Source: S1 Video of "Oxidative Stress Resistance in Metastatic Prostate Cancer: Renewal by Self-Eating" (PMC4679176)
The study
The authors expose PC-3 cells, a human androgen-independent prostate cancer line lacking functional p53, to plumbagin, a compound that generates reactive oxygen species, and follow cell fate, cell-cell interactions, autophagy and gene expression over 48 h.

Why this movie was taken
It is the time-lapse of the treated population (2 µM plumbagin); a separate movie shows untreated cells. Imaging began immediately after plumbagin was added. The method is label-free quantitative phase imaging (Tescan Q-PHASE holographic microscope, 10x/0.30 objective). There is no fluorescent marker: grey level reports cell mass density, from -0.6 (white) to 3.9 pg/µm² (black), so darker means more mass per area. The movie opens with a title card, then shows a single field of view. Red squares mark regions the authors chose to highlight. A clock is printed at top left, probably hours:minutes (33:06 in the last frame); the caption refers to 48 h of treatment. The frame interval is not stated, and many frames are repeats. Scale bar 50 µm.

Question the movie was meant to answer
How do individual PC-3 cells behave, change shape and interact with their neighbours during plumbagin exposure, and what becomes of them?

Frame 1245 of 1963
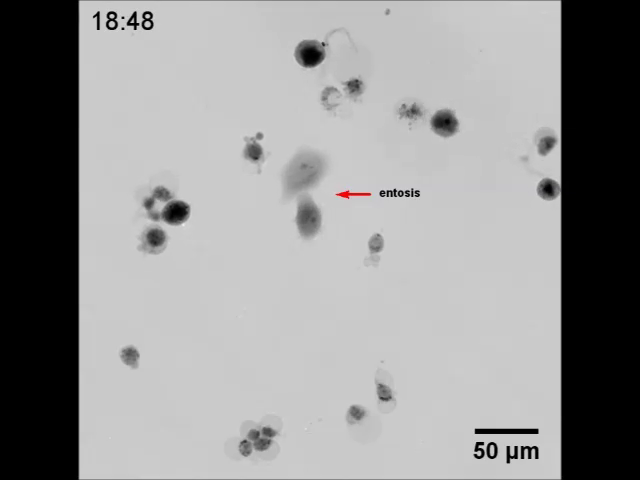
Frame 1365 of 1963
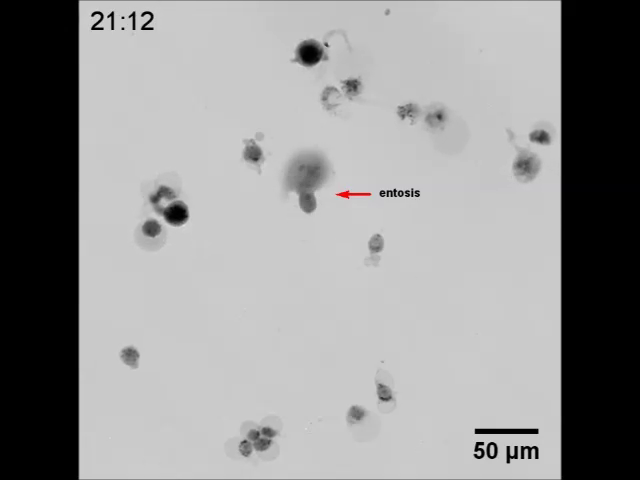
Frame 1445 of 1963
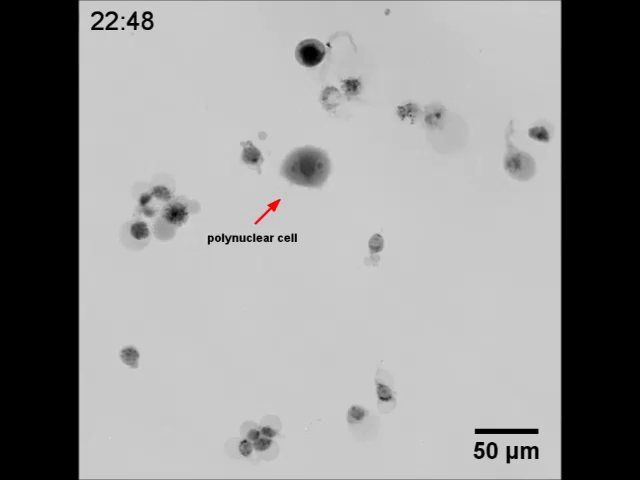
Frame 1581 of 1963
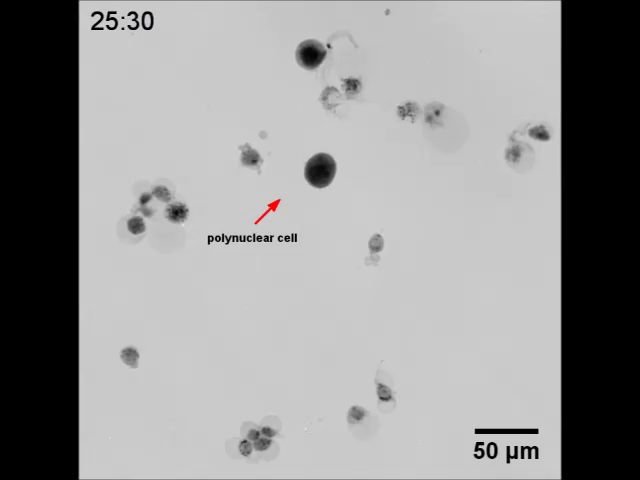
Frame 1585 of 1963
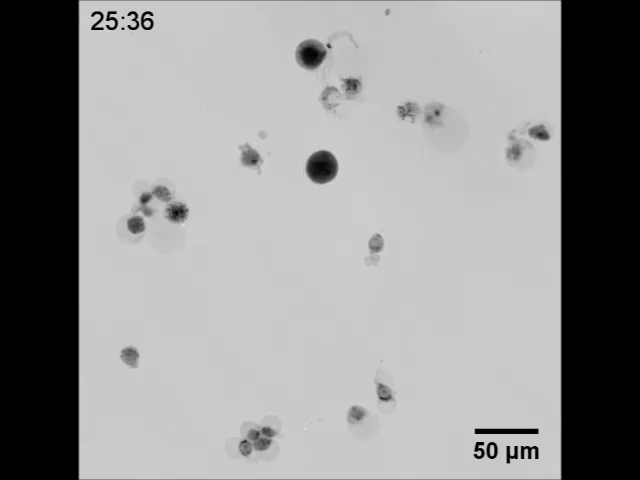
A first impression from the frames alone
One cell's body passes into its neighbour within minutes through a narrow neck, with no vacuole, which looks more like cell fusion than entosis. At 20:48 the triangular cell is still a full-length body outside the spindle cell. At 21:12 only a small rounded lobe remains outside, joined by a narrow neck, and soon after there is one smooth outline. My notes found the summed dry mass conserved to about 2%, with two nucleolus-like spots traceable inside. Known entosis usually takes far longer and leaves a halo-like vacuole around a rounded inner cell; neither fits here. A rapidly widening fusion pore, with the taut host drawing cytoplasm in, would explain the speed, the neck and the missing vacuole. Sliding over or under the neighbour would also conserve mass. Oxidant-induced fusion between tumour cells would be a different source of polynuclear cells from the authors' entosis label. This is one event and the membranes are unmarked.

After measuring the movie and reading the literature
One cell merger labelled entosis resembles fusion
In one pair of drug-stressed cancer cells, one cell empties into its neighbour in about 15 minutes and its material spreads through the recipient with no visible inner cell, which fits true cell fusion somewhat better than the swallowing process (entosis) the authors named, but no membrane was marked to prove it.

What cannot be tested comes first: no membrane or cytosol is marked and the lens is 10x/0.30, so fusion cannot be proved here, and this is one event in one pair of cells. No such merger was seen in the 4 other movies, one of which (untreated) was only sampled.

The event itself is real. An early thin bridge fades by about 3.5 h; new protrusions appear at about 16 h, contact starts near 19 h and partly withdraws. Then the lower, denser cell enters the upper, flatter one. At 21:06 it is whole and outside, at 21:12 a lobe, by 21:21 there is one outline. Between half and two thirds of its mass crosses in the first six minutes, and total mass is conserved within 2%.

A rigid cell slipping over its neighbour should add a compact patch. Instead, at 21:12 99% of the host's inner area has gained mass, without the host shrinking, and 90% of the gain covers twice the area of the donor's own mass. A rigid overlap fits poorly, though the diffuse model was helped by using the observed outline. Two nucleolus-like spots later flank a dense centre. No pale vacuole appears in usable frames, and ten hours later the joint cell loses most of its mass in one step. In S2, engulfment takes about two hours, an inner cell stays outlined, and a vacuole opens.

Several results cut the other way. The outermost far rim hardly changed at 21:12. S2 also lacked a clear pocket for hours. A tight inner cell could push host cytoplasm outward and mimic diffuse gain. The ghost holds a ring-like remnant. MCF7 engulfment is reported as 30-60 min, so the speed is only 2-4-fold faster. The 'taut host' is not supported: the donor is the dense cell. I put fusion at 55-60% and entosis at about 30%.

The paper already features this event. Fig 3A shows the neck; Fig 4 plots the mass step and says 'until cell fusion'; the text notes no bird-eye structure. Its 2.5% frequency against about 50 cells per field suggests very few events (inference). Stress-linked tumour-cell fusion is known, with two-colour evidence in CoCl2-treated colorectal cells and reviews. What remains is a mass-spread map and a probable relabelling of one published event. Cause by the oxidant is untested.

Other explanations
1. Entosis with a tight, unseen vacuole (authors' label), about 30%. For: donor makes the contact, is denser, and rounds at the rear; MCF7 engulfment is reported as 30-60 min (PMC10190626), so the speed differs only 2-4-fold and the first reader's 'far longer' is overstated; ring in the ghost. Against: no inner outline seen, no compact added body, one joint lysis.
2. Sliding over or under, about 7%. For: conserves mass; S3 shows overlap then separation. Against: a rigid-donor overlap fits frame 1373 poorly (squared error 525, against 142 for a diffuse addition and 274 for a scaled host); no separation in 12 h. Caution: the diffuse model was given the observed outline and total mass and the donor was not allowed to deform, so this rejects only a rigid overlap and is not a fair contest between models.
3. Re-fusion of sister cells through a persistent bridge, about 3%. For: thin bridge at 00:00-02:51 and near-equal masses (Fig 4B). Against: no bridge visible from about 03:30 to 15:00; contact remade by new protrusions. Origin before the movie unknown.
4. Artefact (splice, focus, label), <2%: clock continuous, total mass conserved, and the authors' own curves show the same step.

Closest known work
Nearest: PMC4679176 (opened), the same event, labelled entosis with mass plotted and the meeting point called 'place of cell fusion'. Left as new: only the mass-spread map and the argument that this one event is fusion.
PMC6558479 (abstract and passages opened): CoCl2-treated colorectal cancer cells fuse to form polyploid giant cells, seen with two colours; differs in cell type, stressor and labelling.
PMC8435787 (passages opened): review in which stress leads to fusion, grouping entosis under fusion; lists PC-3 polyploidy with docetaxel.
PMC8846309 (passages opened): review of fusion proteins and fusion-derived giant cancer cells.
PMC5101832 (passages opened): one cell pairing gives either fusion (two nuclei in shared cytoplasm) or entosis (large vacuole), told apart with markers; stem cells, not tumour cells.
PMC10190626 (passages opened): MCF7 engulfment 30-60 min, the speed benchmark.
PMC2669054 (opening in search results only): live video of multinucleation in myxofibrosarcoma.

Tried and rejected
Persistent sister-cell bridge: not visible from ~3.5 to ~15 h. Mass rise after 21:27: label text in the mask. First mass run used a guessed pixel size and a crop that cut the cell after 25 h; replaced with the measured 63 px bar and larger crop. Pale-pocket depth at frames 1381-1561: unusable. Ghost as proof of one compartment: ambiguous. High-pass rings may be filter effects. 'Two thirds in six minutes' depends on the dividing line; now given as 53-68%. 'Gain reaches the far rim' narrowed: the outermost 1-4 px barely changed.

